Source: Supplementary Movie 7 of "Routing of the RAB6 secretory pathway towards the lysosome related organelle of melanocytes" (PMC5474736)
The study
The authors study the small GTPase RAB6, found on the Golgi apparatus and on Golgi-derived vesicles, and its binding partner ELKS in cultured melanocytes. They use live imaging, electron microscopy and depletion of either protein to ask what the two do in these cells.

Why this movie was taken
It compares two versions of ELKS in live MNT-1 cells (a human pigmented melanoma line). Top panel: full-length GFP-ELKS. Bottom panel: GFP-ELKS-ΔCt, a C-terminally truncated form lacking the RAB6-binding domain. Both are co-expressed with mCh-RAB6. Green is the GFP-tagged ELKS construct, red is mCh-RAB6; channels are merged, so overlap looks yellow. Spinning-disc confocal, one optical plane (0.3 µm), 300 ms exposure. The printed clock runs from 00:00 to 00:14, apparently min:s (unit not stated), over 10 frames, so roughly 1.5 s apart. Scale bars 5 µm. The white arrowhead in the top panel was added by the authors.

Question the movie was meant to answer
How are the two ELKS constructs distributed and how do they behave over time relative to mCh-RAB6, and does this differ between the constructs?

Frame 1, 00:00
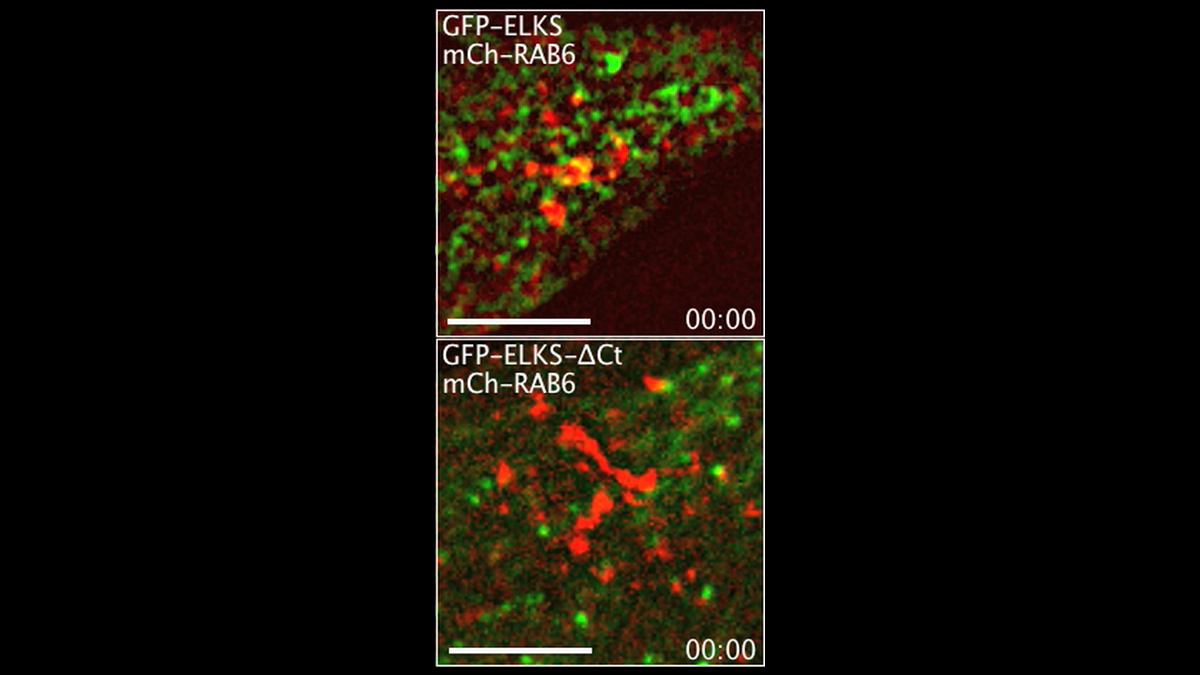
RAB6 is a small GTPase that, when GTP-bound, sits on Golgi membranes and on the carriers that bud from them. In other cells, kinesin moves these carriers outward along microtubules, and ELKS, a coiled-coil scaffold concentrated at cortical patches, binds RAB6 and helps the carriers dock and fuse. A pigment cell also has melanosomes as a possible destination for Golgi cargo. The experiment asks whether ELKS needs its RAB6-binding C-terminus to be placed correctly and to meet RAB6 membranes.

At the start, full-length ELKS is gathered into many patches and short clusters throughout the imaged part of the cell, some near its edge. They could be cortical platforms or ELKS on organelles such as melanosomes, but no marker here tells which. RAB6 labels larger bodies, probably Golgi elements, plus small puncta that are likely carriers. ELKS signal overlaps parts of the central RAB6 body and a few smaller structures, but most ELKS patches lack strong RAB6.

In the other cell, ELKS-ΔCt is mostly a diffuse haze with sparse puncta, and the elongated, ribbon-like RAB6 membranes carry almost none of it. A few puncta still touch RAB6 spots, which may be chance at this resolution. This fits C-terminal-dependent recruitment, though expression level and focal plane may also differ between the cells.

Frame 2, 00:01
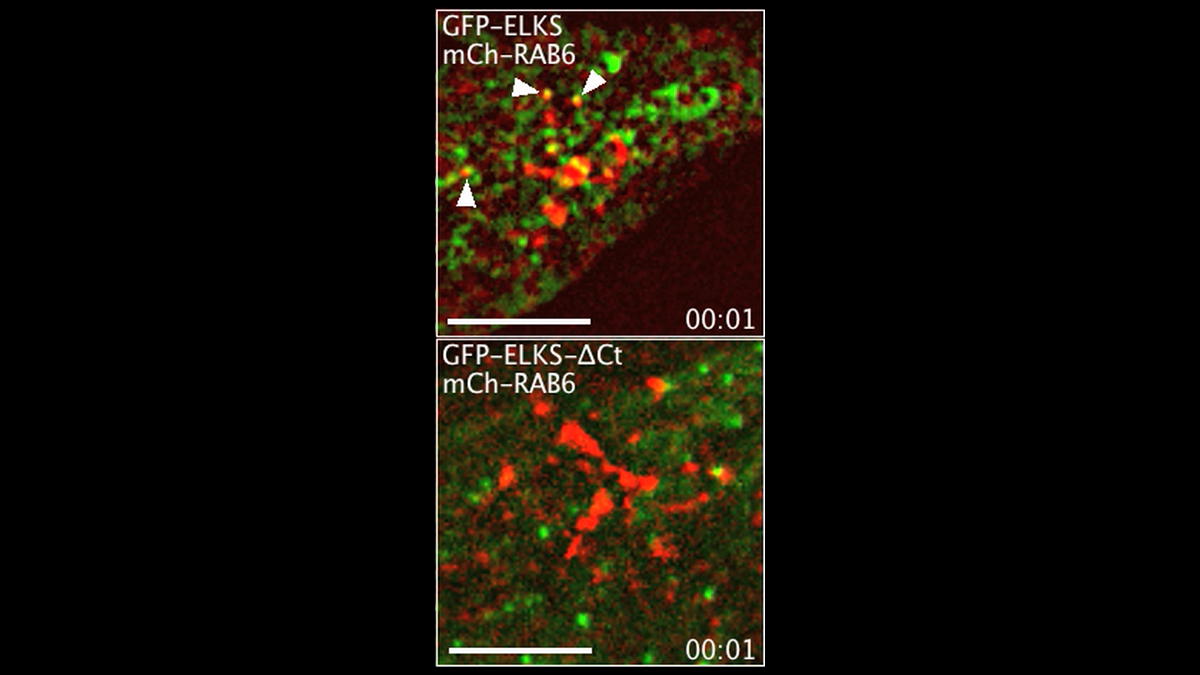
Full-length ELKS is now on a few small RAB6-positive structures of the size expected for carriers, as well as on the large Golgi elements. Of the three puncta the authors mark, the one nearest the bright peripheral ELKS patch already carried both proteins and has barely moved, so that association lasted at least about a second. Its neighbour and an unmarked punctum above the central RAB6 body now show much stronger overlap. ELKS may have joined a RAB6 vesicle, a carrier may have reached an ELKS patch, or both may have drifted into this thin plane; one interval cannot separate these. The large RAB6 bodies hold their places.

In the ΔCt cell, several ELKS-ΔCt puncta stay put while small RAB6 structures rearrange around them. A thin RAB6 strand now lies beside the ribbon, perhaps a tubular carrier, with no clear ELKS-ΔCt on it. The contact near the ribbon's outer end persists, so occasional proximity remains without the RAB6-binding domain.

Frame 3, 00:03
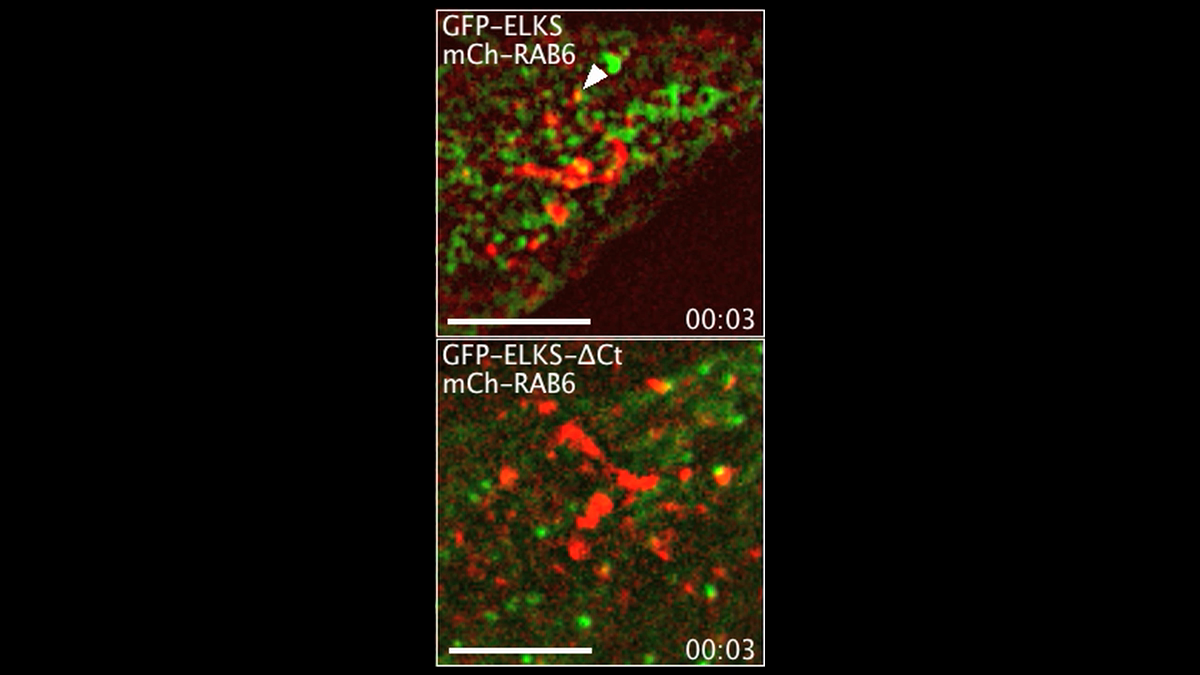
Most of the small ELKS-RAB6 pairings prove short-lived, while one lasts. The punctum about 1.7 µm from the bright peripheral ELKS patch still carries both proteins, almost in place for a third frame, so it is held for about 3 s. A tethered or docked carrier would behave this way. At its marked neighbour RAB6 has gone while a dimmer ELKS spot stays; the unmarked punctum above the central Golgi element has lost most of both signals, and the third marked site keeps only a dim trace. Those carriers may have moved on, fused, shed ELKS or left the thin plane. RAB6 membranes now bridge the central element and its neighbours more continuously, with less ELKS overlap on the central element. New RAB6 puncta in the lower part of the cell lie beside ELKS patches without clearly merging with them.

In the ΔCt cell, the thin RAB6 strand has given way to separate spots, consistent with a tubule breaking up or moving out of plane. Several ELKS-ΔCt puncta stay put. At the contact beyond the ribbon's outer end, the ELKS-ΔCt punctum sits on the flank of a RAB6 body, so persistence alone does not prove C-terminal binding.

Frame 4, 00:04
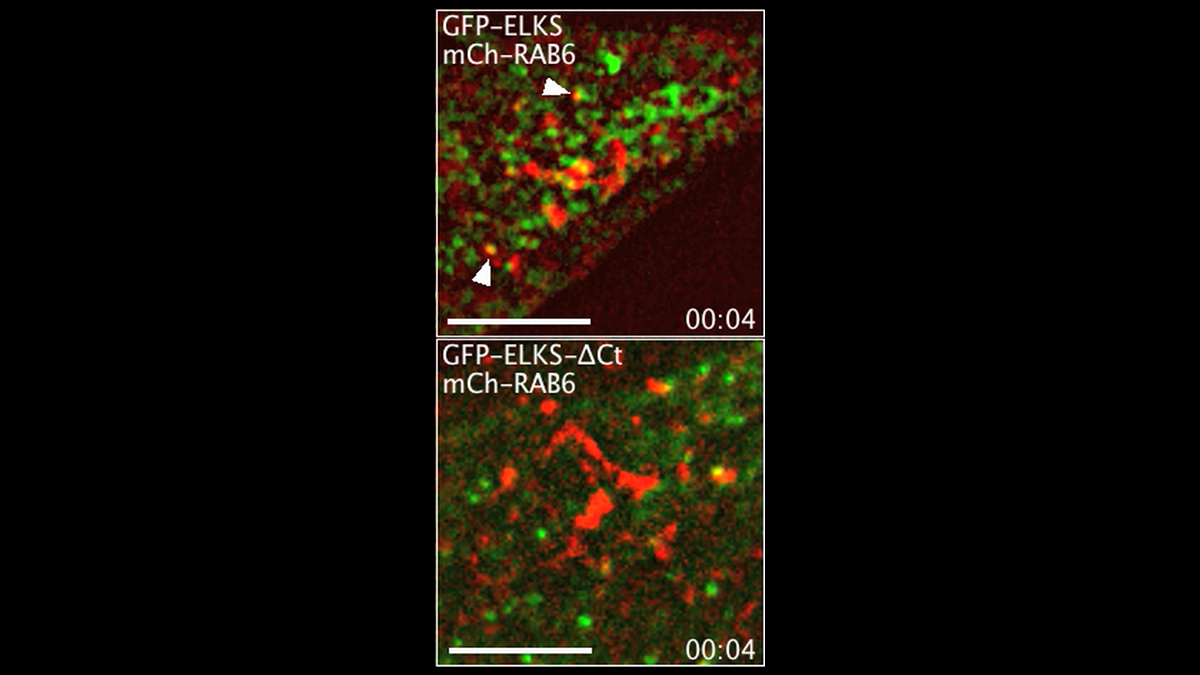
Full-length ELKS now appears on a RAB6 carrier that stayed in place. The punctum the authors newly mark, toward the lower part of the cell, carried mostly RAB6 a frame ago and now carries both proteins. An ELKS patch about half a micrometre away has gone from its earlier site, so it may have moved onto the carrier, though recruitment from the cytosol or a shift in depth would look the same. The long-lived pair near the bright peripheral ELKS patch persists for a fourth frame, about 4 s, which strengthens the case for tethering. In the lower part of the cell, one RAB6 punctum has vanished while its neighbouring ELKS patches remain, so carriers come and go faster than the patches. ELKS overlap on the central Golgi element has risen again, so its earlier drop was probably fluctuation.

In the ΔCt cell, the RAB6 ribbon's upper arm thins into a bent tubule without clear ELKS-ΔCt. At the persistent outer contact, the RAB6 body has stretched so that one lobe lies on the ELKS-ΔCt punctum and the other beside it. The overlap is closer than before, so some association without the C-terminus is possible, although a large body passing over a fixed punctum would look the same.

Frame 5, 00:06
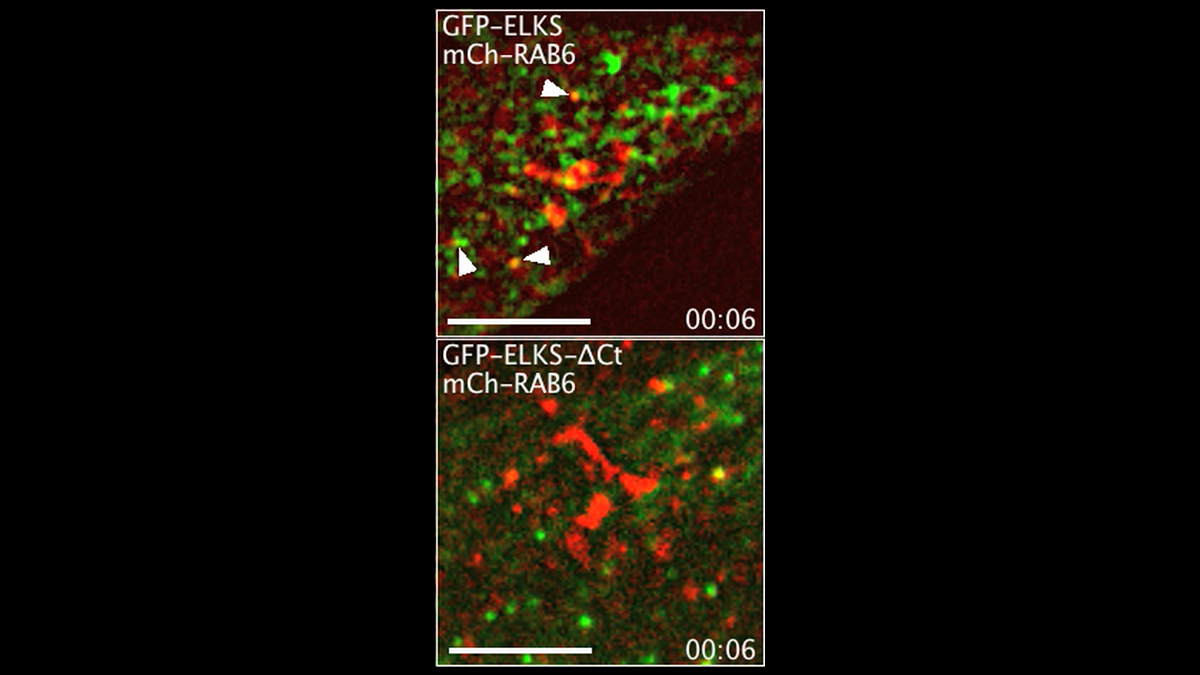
Full-length ELKS keeps exchanging RAB6 partners over this interval, while one pairing holds. The punctum near the bright peripheral ELKS patch carries both proteins for a fifth frame, about 6 s, almost in place, as a tethered carrier would. The carrier marked last time has left its site. About 1 µm away, an ELKS patch already present has RAB6 at its edge and has brightened sharply. The carrier could have travelled there, bringing its own ELKS, at about 0.8 µm/s; RAB6 vesicles in HeLa cells typically run at about 1.2–1.7 µm/s [PMC7710357], so the speed is plausible, but one interval cannot prove identity. At the other newly marked site, RAB6 and ELKS lay side by side and now coincide, consistent with capture at a patch or a small shift. A short, faint RAB6 streak with little ELKS has appeared close to the lower cell edge, perhaps a moving carrier. The outer Golgi element has shortened its arm, keeps its thin link to the central element, and puts out a thin tail on its edge-facing side.

In the ΔCt cell, the outer lobe of the RAB6 body at the persistent contact has gone, yet the punctum left behind carries both signals almost exactly together, which strengthens the case for occasional C-terminal-independent association. The ribbon remains nearly free of ELKS-ΔCt.

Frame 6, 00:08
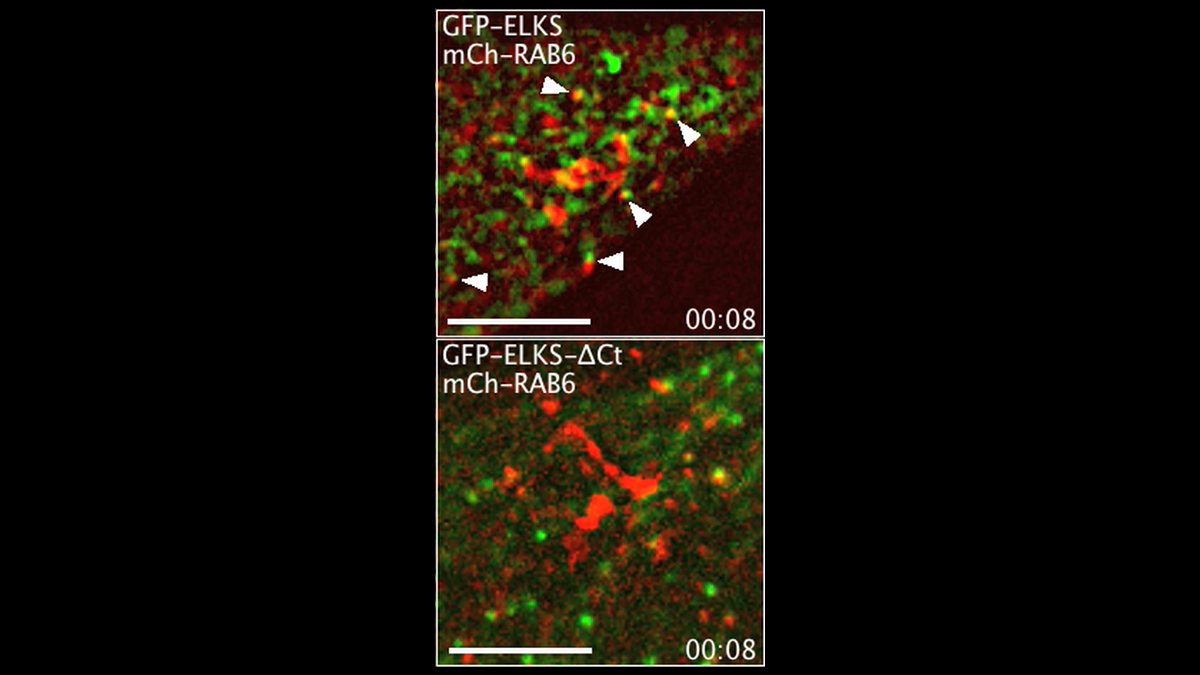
Full-length ELKS keeps pairing with RAB6 carriers at new sites while older pairings end. The punctum near the bright peripheral ELKS patch has held both proteins for about 8 s, still nearly in place, whereas the lower carrier marked last time is gone. Within the outer ELKS cluster, a RAB6 punctum that lay at a patch's edge now coincides with ELKS, as expected of a carrier meeting a patch. Another pairing lies below the outer Golgi element. At the cell edge, RAB6 and ELKS sit end to end, about 0.3 µm apart, where neither was bright before. RAB6 lies about 0.7 µm beyond the faint streak of the last frame, so a carrier may have moved outward. No ELKS patch was visible waiting there, so ELKS may have travelled with RAB6, been recruited, or entered the plane; if the channels were captured in turn, one moving carrier bearing both could also look split. The outer Golgi element extends a clearer thin RAB6 tail, perhaps a forming tubular carrier, and ELKS overlap has increased at its arm and at the opposite end of the Golgi, but not on the central element.

In the ΔCt cell, the ribbon's upper arm stays a thin, bent tubule without clear ELKS-ΔCt. One ELKS-ΔCt punctum stays put as its RAB6 neighbour leaves, suggesting chance proximity there, while the outer contact persists.

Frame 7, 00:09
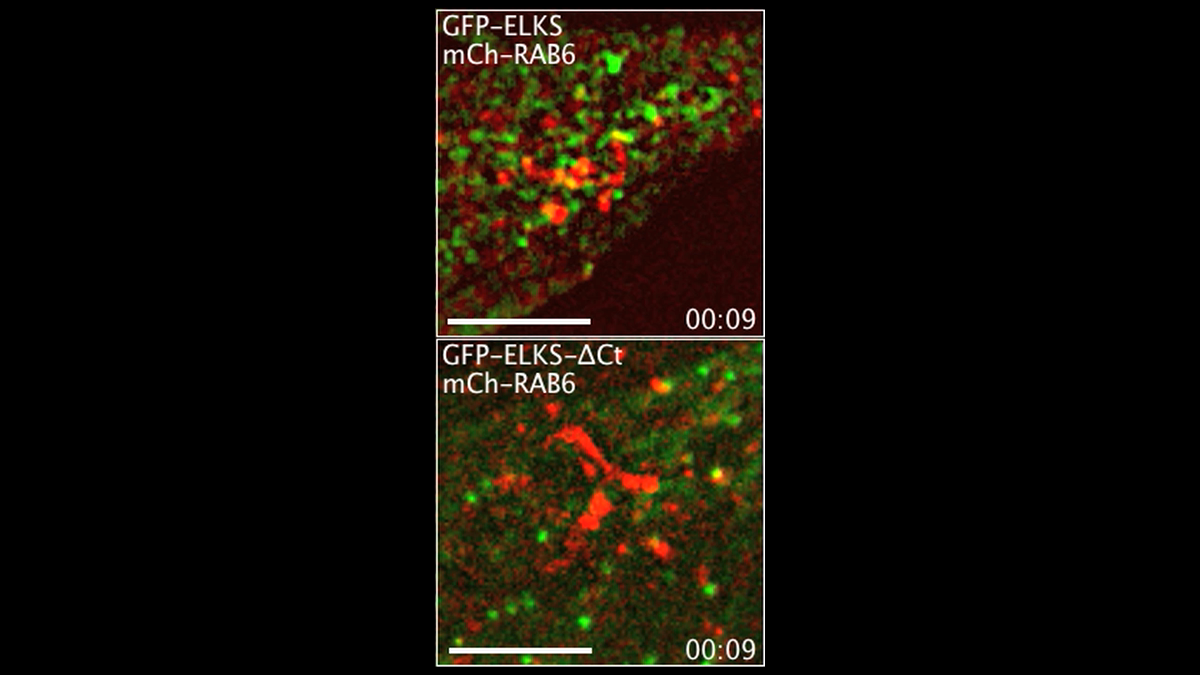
Full-length ELKS stays while RAB6 begins to fade at the long-lived pair near the bright peripheral patch: the RAB6 signal has weakened but still lies on ELKS, nearly in place, after about 9 s. At the cell edge, RAB6 has mostly faded, and a dimmer ELKS spot sits where RAB6 was, about 0.35 µm nearer the edge than before. A carrier that fuses and sheds RAB6 would look like this, but so would departure from the plane, and nothing here reports fusion.

Below the outer Golgi element, the RAB6 spot that overlapped ELKS has gone and the ELKS spot lies alone. The nearby RAB6 tail has gathered into a rounded body on a thin neck, perhaps a carrier about to pinch off. ELKS has brightened sharply into a short bar, partly overlapping RAB6, at the element's opposite tip; this could be recruitment or a moving carrier smeared during exposure.

In the ΔCt cell, a thin curved RAB6 tubule now bridges the ribbon and the neighbouring large RAB6 body, so these Golgi elements may be connected, while the ribbon's bent tip has shortened. The ribbon remains nearly free of ELKS-ΔCt. The outer contact still persists.

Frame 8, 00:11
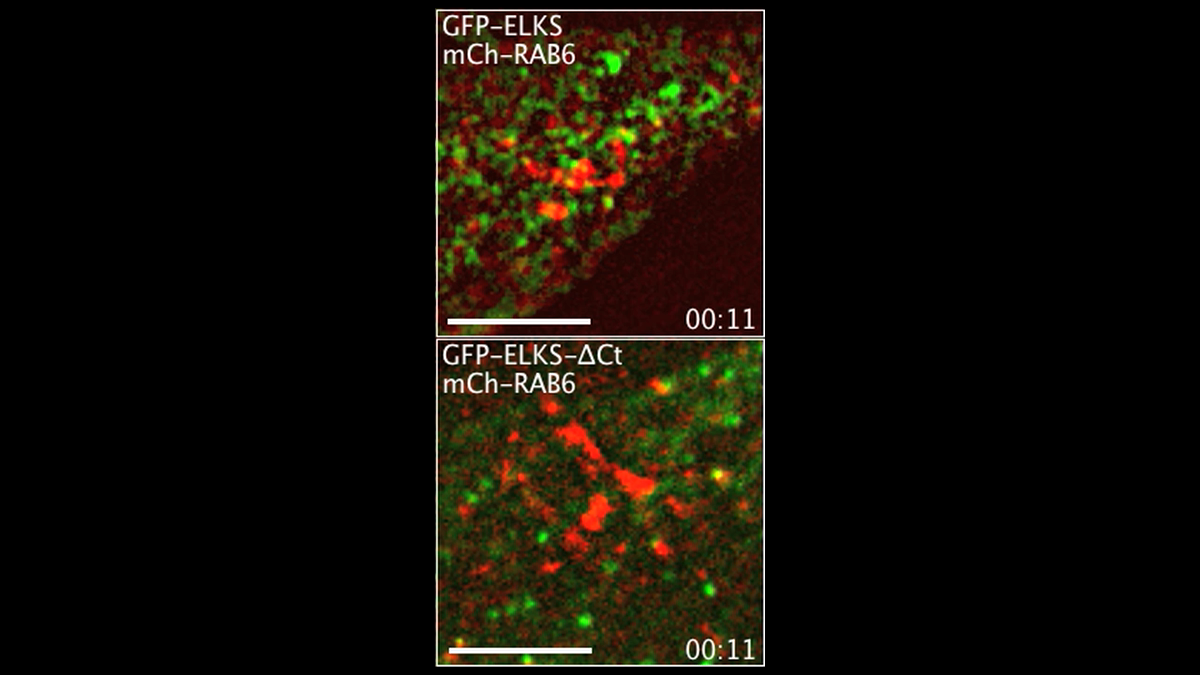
RAB6 has left two sites where ELKS remains. At the long-lived pair near the bright peripheral patch, RAB6 has faded into the background after at least 9 s while ELKS stays, as expected if a carrier fused, shed RAB6 or left the plane. At the outer Golgi element, the rounded body on its thin neck is gone, and a small spot carrying ELKS with some RAB6 lies almost in its place. The ELKS spot that lay about 0.5 µm away is no longer at its old site and has probably moved there. This fits a carrier pinching off while a remnant meets ELKS, but retraction of the tail or a move out of the plane fits too, since no detached carrier can be followed. The ELKS bar at the element's opposite tip has broken into spots that stay bright, with less RAB6 overlap, so ELKS is kept at this tip. A RAB6 punctum now lies against an ELKS patch on the far side of the central element, while the pairing at the cell edge has disappeared.

In the ΔCt cell, the ribbon's two outer lobes have drawn into one wedge, and its bent tip and the bridge to its neighbour are gone from the plane. These membranes still carry little ELKS-ΔCt. The outer contact persists, as do two other RAB6-ELKS-ΔCt pairs with offset signals. Stable association is therefore not exclusive to full-length ELKS; the clearer difference is ELKS-ΔCt's scarcity on Golgi membranes.

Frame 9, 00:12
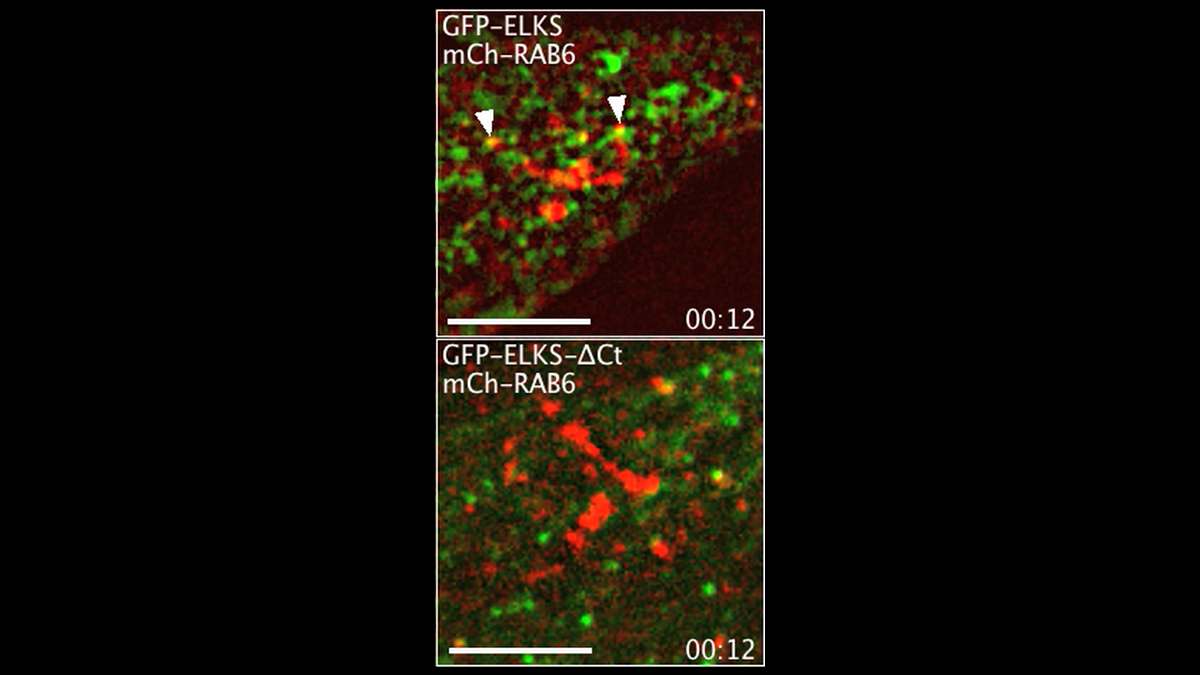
Full-length ELKS meets RAB6 at two newly marked sites and one unmarked site. A small RAB6 spot now caps the ELKS patch at the tip of the outer Golgi element, beyond the element's arm, and the two signals overlap at their junction. It may be a carrier that left the arm and was caught by ELKS, although overlap was already there in earlier frames. The joint between the arm and the rest of the element, already dim for several frames, is fainter still, so Golgi membrane may be dividing here or tilting out of plane.

At the other mark, RAB6 and ELKS coincide about 0.5 µm from where RAB6 touched an ELKS patch before. That earlier patch is still in place, so one RAB6 carrier may have passed from it to another ELKS spot, though a new encounter is also possible. Just above the central Golgi element, a RAB6 spot has brightened on an ELKS patch that was already there, consistent with arrival of a carrier. A weak RAB6 spot also lies beside the patch that held the long-lived pair, perhaps a new visitor. The small pair at the site of the former tail is gone.

In the ΔCt cell, the outer contact persists with RAB6 more offset. The wedge's end shows slight overlap, but the ribbon otherwise remains nearly free of ELKS-ΔCt.

